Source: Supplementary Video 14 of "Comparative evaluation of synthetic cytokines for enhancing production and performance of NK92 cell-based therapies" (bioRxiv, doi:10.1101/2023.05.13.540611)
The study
The authors engineer the human natural killer-like line NK92 to express one of several synthetic cytokines, membrane-bound or soluble, and compare growth, activity against tumour cells and effects on neighbouring cells.

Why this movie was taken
It is one of a set of time-lapse co-cultures ("killing assays"), one per NK92 line, with K562-only and empty-vector NK92 controls in other files. Here NK92 carry eIL15, a soluble fusion of IL15 and the IL15Rα sushi domain. They were kept without IL2 for 1 day, then mixed with K562 tumour cells at about 3 NK92 per K562. K562 express mScarlet-I (red); NK92 express mNeonGreen (green); DAPI in the medium (blue) marks dead cells. The colour assignment is inferred from the markers and filters. Single field, 10x objective. The printed clock runs from 0h00m to 4h00m over 25 frames, so about 10 min per frame (methods say imaging every 5 min). No scale bar. The white boxes are not explained.

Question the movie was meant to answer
How do the NK92 and K562 cells behave together over 4 h, and does DAPI staining change, in which cells and when?

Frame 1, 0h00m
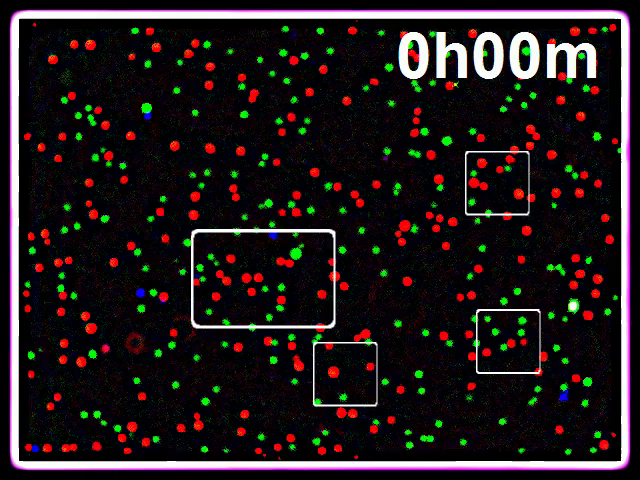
Two human leukocyte lines have just been mixed: K562 leukaemia cells, marked by mScarlet-I, and NK92 killers, marked by mNeonGreen. K562 carry almost no MHC class I, so they give NK cells little inhibitory signal. In NK cells generally, a killer crawls to a target, forms an immune synapse and releases perforin and granzymes. A dying target's membrane then becomes permeable, which lets DAPI reach its DNA. NK92 normally depend on added IL2. These cells have had none for a day, so the secreted eIL15, which should signal through the shared IL2/15Rβ–γc receptor, is probably what sustains them. The movie tests whether they can still find and kill targets.

At the start, the two populations are interspersed, mostly as separate, rounded cells. Some NK92 already lie beside K562, but one frame cannot tell a synapse from chance settling. The K562 appear somewhat larger, and the two types look closer to equal in number here than the nominal 3:1. Nearly all cells exclude DAPI. The few positive bodies, mostly without either reporter, are probably cells that died before or during mixing; one or two K562 may also carry some DAPI. This is the low baseline against which new death can be judged.

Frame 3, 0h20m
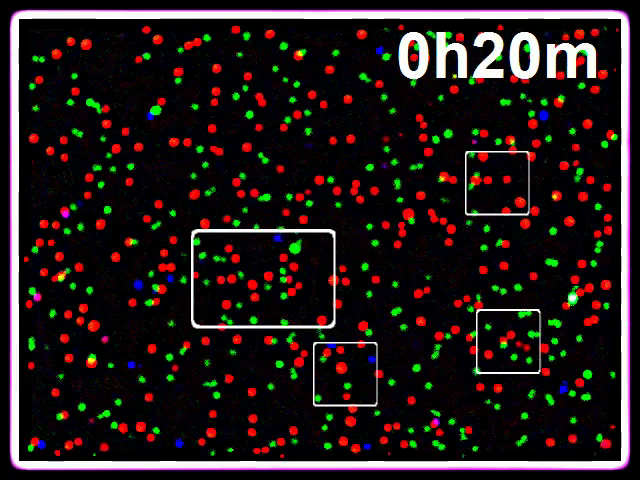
NK92 cells are beginning to engage K562, while death remains sparse. More cells are in view by 0h10m, most simply because they are still sinking into the focal plane, so some new neighbours result from settling. By 0h20m, though, small patches where mNeonGreen overlaps mScarlet-I have appeared on scattered K562, including several around the upper-right box. An NK92 cell is probably pressed against or lying over each of these targets; this resolution cannot show a synapse. Some NK92 also look less round or sit in pairs, consistent with crawling and with NK92's tendency to clump.

DAPI-positive bodies rise from about 7 to 19, but about two-thirds carry neither reporter and appear without a visible dying precursor, so they are probably already-dead cells settling in. A few now combine DAPI with mScarlet-I. One is informative: in the large box, a K562 touched by an NK92 at 0h10m carries a trace of DAPI at 0h20m. This could be the first kill, since perforin can permeabilise a target within minutes of contact in other NK assays; others may have arrived dead. Most K562, including many touched ones, still exclude DAPI.

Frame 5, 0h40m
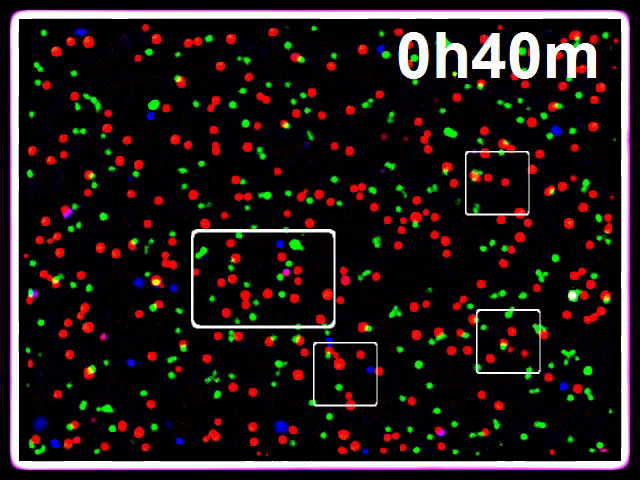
NK92 cells are now holding on to K562, and the first convincing K562 death appears. In the upper-right and lower-right boxes, NK92–K562 pairs stay together through the whole interval while nearby cells shift, which supports adhesion over chance settling. NK92 also gather into pairs and small lobed clumps, some away from any target, so part of the clustering is NK92 sticking to each other.

In the large box, the K562 touched by an NK92 since 0h10m, with only a trace of DAPI at 0h20m, is clearly DAPI-positive by 0h30m and strongly so at 0h40m, with NK92 still beside it. Contact before membrane failure fits a perforin-mediated kill, although spontaneous death remains possible. Another K562 just outside that box turns weakly positive without an attached killer, so not every death need follow a contact visible here. Most contacted K562 still exclude DAPI: contact has not yet led to lysis, or their membranes fail later.

The large, blurred DAPI bodies newly visible near the lower edge carry neither reporter and are probably drifting dead cells or debris, not fresh kills.

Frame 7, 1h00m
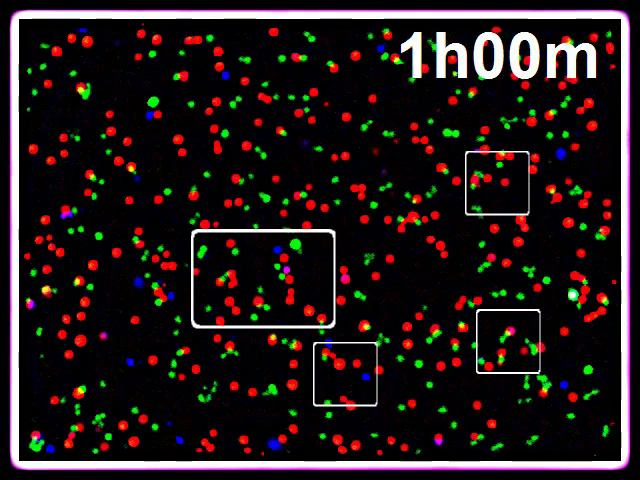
NK92 cells are now converting some contacts into kills, though slowly and in few targets. The clearest case is in the lower-right box: a K562 still excludes DAPI at 0h50m with an NK92 close by, then is DAPI-positive at 1h00m with an elongated NK92 against it. That order, contact before membrane failure, fits perforin-mediated lysis better than spontaneous death. The long-held target in the upper-right box may also be taking up a little DAPI, but the overlapping NK92 makes this uncertain.

In the large box, previously separate K562 draw together with an NK92 between them, and all still exclude DAPI. A crawling NK92 is probably pulling its targets along. The earlier dead K562 there keeps its DAPI and its NK92 neighbours, so these killers have not visibly moved on.

NK92 look more irregular and form lobed chains, suggesting active motility and self-adhesion without added IL2. DAPI-only bodies barely increase, so new death is mainly in K562.

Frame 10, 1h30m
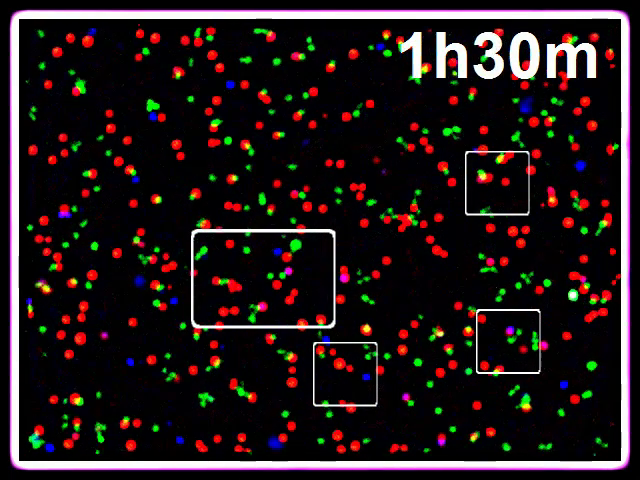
NK92 cells are continuing to kill, one target at a time, and two sequences are now clear. In the large box, a K562 touched by an NK92 since 0h50m carries only a trace of DAPI at 1h00m and is strongly positive by 1h20m. Between the two lower small boxes, another K562 meets a single NK92 at about 1h10m while excluding DAPI, shows a little at 1h20m and is bright by 1h30m. Both membranes failed within roughly 10–30 min of contact, as expected for perforin-mediated lysis. The NK92 stay beside their corpses, gathering into a clump in the large box by 1h30m.

Right of the upper-right box, a slower target turns positive by 1h20m after carrying an NK92 since about 0h20m; the NK92 signal now overlies the adjoining live K562.

In the lower-right box, the K562 killed earlier keeps its DAPI but is losing mScarlet-I, probably because the protein leaks out while DNA stays behind. So some DAPI-only bodies could be older K562 deaths.

Contact still does not guarantee death: NK92 stretch between K562 in the large box, and a clump below it crawls between two others, yet these targets exclude DAPI.

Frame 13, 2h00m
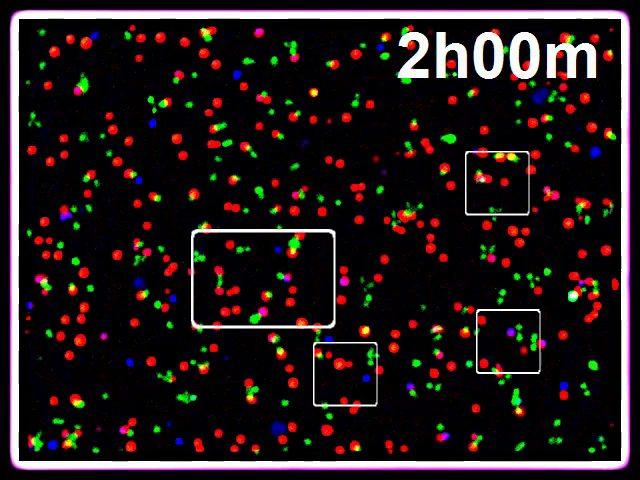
NK92 cells are still killing singly, and one probably takes a second target. Just right of the upper-right box, an NK92 had lain on one K562 since about 0h20m until that cell turned DAPI-positive near 1h20m; by then the NK92 signal overlay the adjoining K562, which still excludes DAPI at 1h30m and becomes positive by 1h50m. At 2h00m the NK92 lies between both dead cells. This fits serial killing, although a second, hidden NK92 cannot be excluded.

Just below the large box, a K562 held by an NK92 since about 0h30m begins to take up DAPI by 1h40m, a slow target. Inside the upper-right box, the long-held target's DAPI shows more clearly, strengthening the earlier tentative call. Yet the NK92 lying over K562 at that box's upper edge, and the clump around a K562 group to its left, have not visibly permeabilised those targets.

Dead K562 are losing mScarlet-I while retaining DAPI: one between the two lower small boxes fades by nearly half within 30 min, supporting protein leakage. One compact body in a lower NK92 clump carries both mNeonGreen and DAPI, and still does when it separates briefly at 1h50m, which favours a permeable NK92 over an attached corpse.

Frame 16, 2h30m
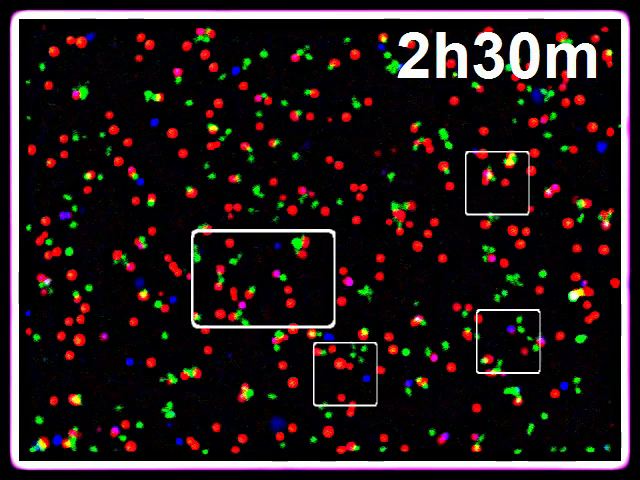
NK92 cells are reaching from finished targets to live ones while killing continues at much the same slow pace. At the bottom of the large box, the NK92 clump beside a dead K562 stretches away after 2h00m and by 2h10m is pressed against a live neighbour, which still excludes DAPI at 2h30m. The corpse shifts with them, so the clump is probably still attached while it probes a second target. Nearby, another NK92 crawls around its corpse without leaving.

Just below that box, two NK92–K562 pairs merge by 2h10m. One K562 was already taking up DAPI before the merger and is now strongly positive, so its own attached NK92, not the newcomer, probably began the kill.

Contact alone remains a poor predictor of prompt death. The bright clump at the top of the large box draws its two K562 together, and NK92 left of the upper-right box bunch several targets, all without clear DAPI uptake. In the lower NK92 clump, DAPI stays with the same rounded mNeonGreen body as the clump changes shape, so one NK92 is probably permeable and being carried by its neighbours.

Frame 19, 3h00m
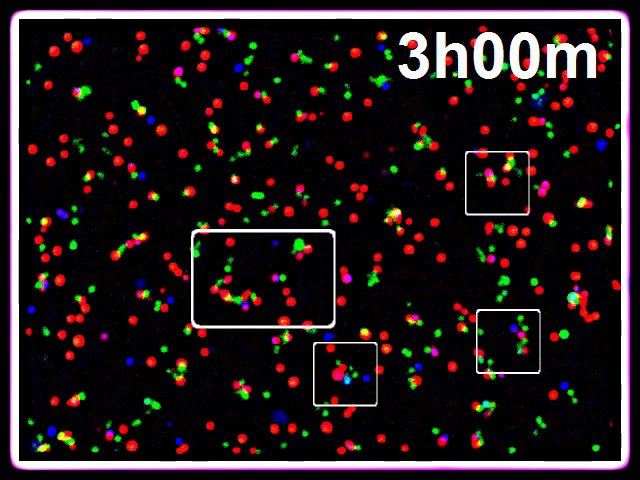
More K562 held for a long time are now losing membrane integrity, so NK92 contact can precede death by well over an hour. Left of the upper-right box, a K562 bunched by NK92 begins to carry DAPI around 2h40m and is clearer by 3h00m; one in the bright clump at the top of the large box also turns weakly positive by 2h50m. I therefore soften my remark that contact poorly predicts death: some targets were delayed, perhaps awaiting a lytic hit or further hits.

In the lower-middle box, NK92 close on a large K562 and a small one touching it. By 2h50m the large cell takes up some DAPI, and a strongly DAPI-positive body with only residual mScarlet-I lies where the small one had been, under an NK92. The small K562 has probably lysed and leaked within 10 min, and the mNeonGreen overlap is then a killer on its corpse, not NK92 death. The body near the right edge that carries mNeonGreen and DAPI has done so since 0h00m, so it is not a new death either.

NK92 also pull a dead K562 into the lower-right box, so adhesion outlasts killing, and string live K562 into an arc in the large box. Most K562 still exclude DAPI.

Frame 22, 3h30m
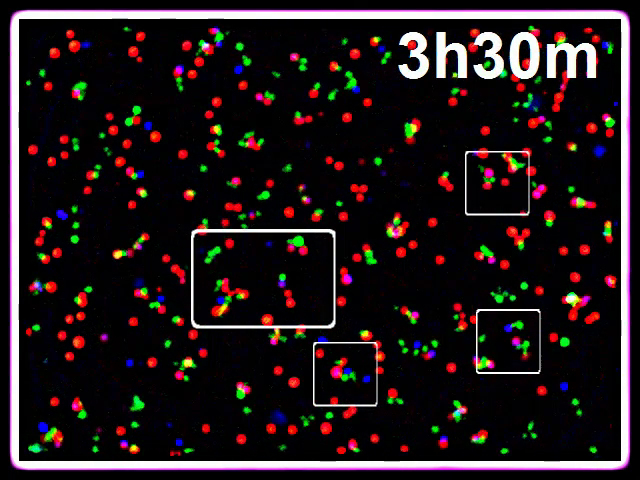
NK92 cells are now pulling live and dead K562 into tighter groups, while killing continues slowly. In the large box, the arc of K562 folds into a U by 3h10m and a compact cluster by 3h30m, with NK92 threaded between the targets. Crawling NK92 adhering to several K562 probably supply the pull. The corpse travels with them and ends up DAPI-positive with little mScarlet-I, consistent with further protein leakage.

In the bunch left of the upper-right box, DAPI is now distinct in at least one K562, strengthening the delayed-death call. Just above the large box, a small K562 flanked by NK92 at 3h00m takes up DAPI by 3h10m and brightens steadily to 3h30m, another contact-then-death sequence. Several K562 without NK92 neighbours barely move and still exclude DAPI, arguing against general culture death.

In the lower-middle box, the DAPI body and mNeonGreen lie side by side by 3h30m, as expected if an NK92 had been lying over a K562 corpse. Two large-box NK92–corpse overlaps at 3h20m separate similarly.

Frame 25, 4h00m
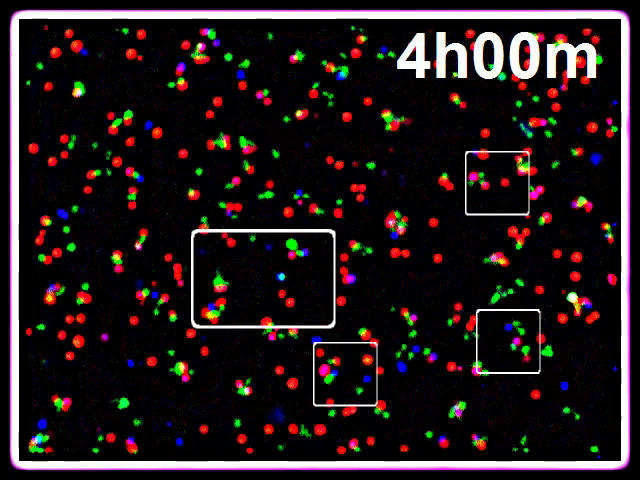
NK92 cells are still killing K562 at 4 h, and the slowest contacts continue to yield deaths. At the top of the large box, one of the two K562 held by the bright NK92 clump becomes strongly DAPI-positive by 3h50m, then loses much of its mScarlet-I by 4h00m, so protein leakage can follow permeabilisation within about 10 min. A body at the edge of the bunch left of the upper-right box similarly goes from mixed signal to DAPI alone over 20 min, probably another leaking K562. The lower-middle target keeps its DAPI, supporting that earlier call.

The large-box cluster is now splitting: a free NK92 clump crawls down onto its upper K562, while others stay with the lower group. One K562 there, held by an NK92 since 1h40m, still excludes DAPI. Nearby, mNeonGreen and DAPI coincide at 4h00m as they did at 3h20m, having lain side by side between, so an NK92 is climbing over a corpse, not dying.

About one in five K562 with visible mScarlet-I now carries DAPI: roughly 23% of those touched by NK92 but only 3 of about 49 untouched. These eIL15 NK92 therefore remain motile and lytic without added IL2, but killing is incomplete at 4 h; this movie alone cannot isolate eIL15's contribution.

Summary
NK92 cells kill K562 by touching them. In NK cells generally, a synapse delivers perforin and granzymes, and DAPI then enters the permeabilised target. Here, both populations start interspersed and mostly DAPI-negative (0h00m). Settling brings some cells together by 0h20m, but several NK92–K562 pairs persist, indicating adhesion, and the first convincing K562 death, in the large box, follows contact at 0h10m and is clear by 0h30m. Contact followed by DAPI uptake is also clear in the lower-right box at 0h50m–1h00m, the large box at 0h50m–1h20m and between the two lower small boxes at 1h10m–1h30m. Killing continues one target at a time, and one NK92 probably takes two targets (0h20m–1h50m). Some K562 held for an hour or more turn positive from 1h40m, with others at 2h40m–3h50m. NK92 become irregular, clump with each other, crawl, stay on corpses and pull K562 into groups, most visibly at 3h00m–3h30m. Many dead K562 lose mScarlet-I but keep DAPI, probably through protein leakage. At 4h00m about four in five visible K562 still exclude DAPI. These NK92 therefore remain motile and probably lytic without added IL2, but clearance is incomplete.

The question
The movie answers this largely. NK92 form lasting contacts and mixed clumps with K562 (compare 0h00m with 0h40m, 2h00m and 4h00m). DAPI staining increases steadily, mainly in K562 touched by NK92: DAPI-positive K562 rise from about 1% at 0h00m to 4% at 1h00m, 8% at 2h00m, 13% at 3h00m and 19% at 4h00m. At 4h00m about 23% of touched K562 are positive, against 3 of about 49 untouched. In the K562-only movie no more than about 1% are positive over 4 h, so spontaneous death explains little. These are approximate, because overlapping signals blur assignment and dead K562 that lost mScarlet-I drop out. DAPI-only bodies include early debris and such leaked K562. NK92 death looks rare: most mNeonGreen–DAPI overlaps were NK92 lying on corpses, but one compact body in a lower clump carries both signals from about 1h00m to 3h10m and is probably a permeable NK92. eIL15's contribution cannot be judged cleanly. In the soluble empty-vector co-culture, DAPI later spreads over most K562, touched or not, and NK92 signal largely leaves the field. In the membrane-bound empty-vector co-culture few K562 turn positive (about 2%), but its NK92 are barely visible and it is not the matched control.

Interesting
1. Delay from contact to DAPI uptake ranges from about 10–20 min to well over an hour, and one K562 held from 1h40m never turns positive. Slow targets may need several sublethal hits, as shown for cytotoxic T cells (PMC8410835), or a late-polarising killer. NK cells also differ in potency: in one study a small fraction did much of the killing of K562 (PMC4820656). Moderately sure, because overlapping cells hide the exact start. Test by imaging single pairs with granule and calcium reporters, and by counting hits per target.

2. NK92 often stay on corpses and drag them along, sometimes while pressing on live neighbours. Slow detachment could limit serial killing, or clumps could share targets. Attachment is fairly sure; its cost is a guess. Test by tracking individually labelled NK92 and measuring detachment times with and without IL2 or eIL15.

3. Dead K562 differ in mScarlet-I loss: some fade within about 10–20 min of strong DAPI uptake, while an apparently isolated one near the left side, positive from the start, keeps about three-quarters of its displayed mScarlet-I for 4 h as its DAPI doubles. Death modes or membrane damage may differ. Low confidence, from few cells and saturated display. Test with raw intensity traces, caspase reporters and perforin-deficient NK92.

